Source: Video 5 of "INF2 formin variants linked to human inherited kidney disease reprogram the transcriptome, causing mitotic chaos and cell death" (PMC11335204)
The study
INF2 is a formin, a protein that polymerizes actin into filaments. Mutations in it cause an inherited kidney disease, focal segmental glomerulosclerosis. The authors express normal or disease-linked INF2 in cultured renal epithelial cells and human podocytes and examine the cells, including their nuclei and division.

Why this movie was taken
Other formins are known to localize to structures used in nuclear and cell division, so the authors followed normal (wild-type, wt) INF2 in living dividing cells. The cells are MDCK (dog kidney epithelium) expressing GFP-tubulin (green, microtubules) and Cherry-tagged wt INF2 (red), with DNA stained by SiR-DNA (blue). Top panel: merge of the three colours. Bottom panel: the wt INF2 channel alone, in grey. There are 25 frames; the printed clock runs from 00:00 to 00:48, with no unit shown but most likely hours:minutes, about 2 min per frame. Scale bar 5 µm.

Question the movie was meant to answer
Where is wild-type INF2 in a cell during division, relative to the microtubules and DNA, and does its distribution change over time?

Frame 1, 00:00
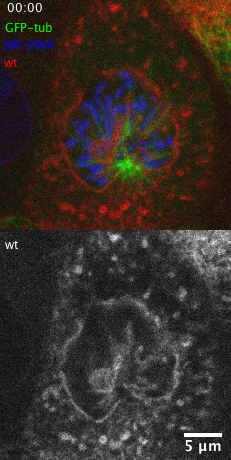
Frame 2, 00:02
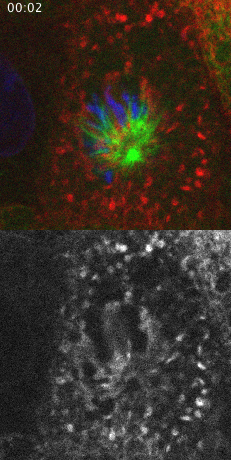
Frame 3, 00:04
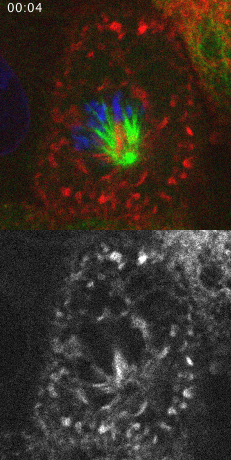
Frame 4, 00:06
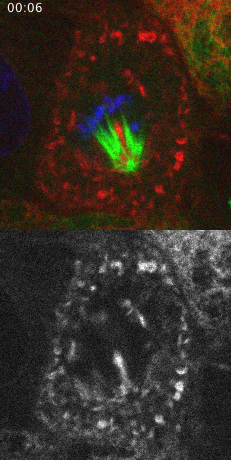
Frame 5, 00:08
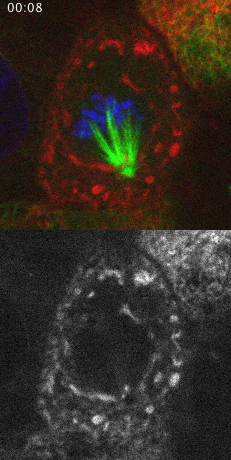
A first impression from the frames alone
The transient INF2 wedge in the spindle occupies the same place as an INF2 fold already inside the nucleus before the rim is lost. Seen: at 00:00, with the rim still mostly present, INF2 forms a vertical column and rounded patch inside the nucleus next to the aster's indentation. At 00:02, 00:04 and 00:06 INF2 strands, then a wedge, then a narrow rod lie at nearly the same position and point to the same pole. The notes treat these separately. Inference: the wedge is probably the remains of an aster-driven deep envelope invagination, combed into line by the fibres and then cleared by 00:08, rather than INF2 newly recruited to the spindle. If so, invaginated envelope clears later than the outer rim, which disappeared within 2 minutes. Identity between frames is not proven at this interval.

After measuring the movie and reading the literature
Membrane-like INF2 rod lingers in early spindle
In one dividing dog kidney cell, INF2 seen inside the nucleus beside a spindle pole is followed within six minutes by a bright INF2 rod between spindle fibre bundles that is gone from view by eight minutes; leftover nuclear membrane is the likely but untested explanation.

The decisive tests are missing: no membrane or lamina marker, no photoactivation, no 3D, no microtubule block. The one available identity test for the key step, fold to strands, was not significant (p=0.135). Everything rests on 1 cell in one plane.

What is seen. As an animal cell enters division, microtubules help tear the nuclear envelope and membrane is cleared from the spindle. At 00:00 most of the INF2 rim is present, yet INF2 also forms a column and rounded patch among the chromosomes beside the aster. Strands, a wedge and a rod pointing to the same pole follow at 00:02, 00:04 and 00:06. Centroids step 1.5, 0.4 and 1.2 um, though relative to the pole the object drifts about 1.6 um sideways. The rod fills a gap between tubulin bundles and is too bright for bleed-through. Bright INF2 in the spindle hull falls from 18% of pixels at 00:06 to 1% at 00:08 and none from 00:12. The observation is confirmed in 1 of 1 cell.

What is inferred. The strands-to-wedge link is strong (0.007), wedge-to-rod is marginal (0.065), fold-to-strands fails. The summed INF2 in a 20 px disc is nearly level for three frames (69k, 73k, 74k) while the object narrows, favouring compaction. Against this, a 14 px disc rises 23%, peak brightness rises from 136 to 203, and object totals are constant only at middle thresholds, so some recruitment is not excluded. An en face envelope, a trapped ER sheet, or movement out of plane at 00:08 also remain open. I give 65% to an envelope remnant and 45% to this particular fold. The claim that folded membrane clears later than the rim is not supported: an upper-right piece, plausibly rim, can be followed to 00:08 or 00:10. Aster-driven folding, combing and clearance are untested.

The source. The text says wild-type INF2 was excluded from the mitotic apparatus and spindle space. Fig. 7A shows this same cell with fold and strands at 0 and 2 min, then skips to 12 min. In this cell the statement fits the mature spindle but not the first minutes. Fig. 4H scores about 19% of wild-type mitotic cells with ER invasion, so membrane in such spindles is not exceptional. None of the four other movies covers wild-type INF2 at envelope loss.

Nearest opened paper: PMC6634967, envelope remnants persisting for minutes around chromosomes. What is left as new is INF2's place in a probable remnant inside one half-spindle: a small new case of a known process.

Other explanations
Probabilities: envelope remnant 65% (including rival 2), ER sheet 22%, recruitment 8%, unassigned 5%. (1) Ordinary ER sheet caught in the early spindle, unrelated to the fold, 22%. For: similar bright rods surround the spindle at 00:06-00:12; about 19% of wild-type mitotic cells are scored with ER invasion (Fig 4H); the frame 1-2 link is no better than chance. Against: order, direction and timing at envelope loss. (2) Top or bottom envelope cut en face, so 'inside the nucleus' is only apparent; about 15 of the 65%. For: diffuse patch, chromosomes leaving focus in frames 2-4. Against: the column runs towards the aster. (3) INF2 newly recruited to spindle actin or microtubules, 8%. For: peak rises 136 to 203, radius-14 sum rises 23%. Against: avoids tubulin (correlation -0.10 to -0.01 in frames 2-4), wider discs rise only 5-7%, absent from the mature spindle. The lack of spindle F-actin in one mutant cell is weak evidence, being a different INF2 and later stage. (4) Out-of-plane movement as the reason for loss at 00:08: compatible with all, not excluded. (5) Bleed-through or duplicate frames: rejected.

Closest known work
Nearest opened: PMC6634967, human cells: envelope remnants persist for minutes after breakdown and carry a contractile actin network on their cytoplasmic face, continuous to about 6 min. Same: remnant, time scale. Differs: remnants surround the chromosomes; no INF2 or wedge inside the half-spindle in the passages read. PMC7028370 (opened): states that microtubules tear the envelope in mammalian somatic cells by a dynein-dependent process (citing Beaudouin 2002, Salina 2002); its own data are starfish oocytes. PMC5974750 (opened, abstract only): same statement. PMC9066052 (opened): membrane-free exclusion zone and need for clearance; metaphase. PMC7773337 (opened): failed membrane removal from chromatin. The 2002 primary papers were not opened. Left as new: only INF2's location in a probable remnant between fibre bundles, in 1 cell.

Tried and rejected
Bleed-through (rejected); repeated frames (rejected); brightest-tubulin pole finding failed at frame 4, replaced by a guided local search; constant total signal as proof of identity (threshold-dependent); position link frames 1-2 (not significant); invagination outlasting the rim (not supported); repeat in other movies (not testable).

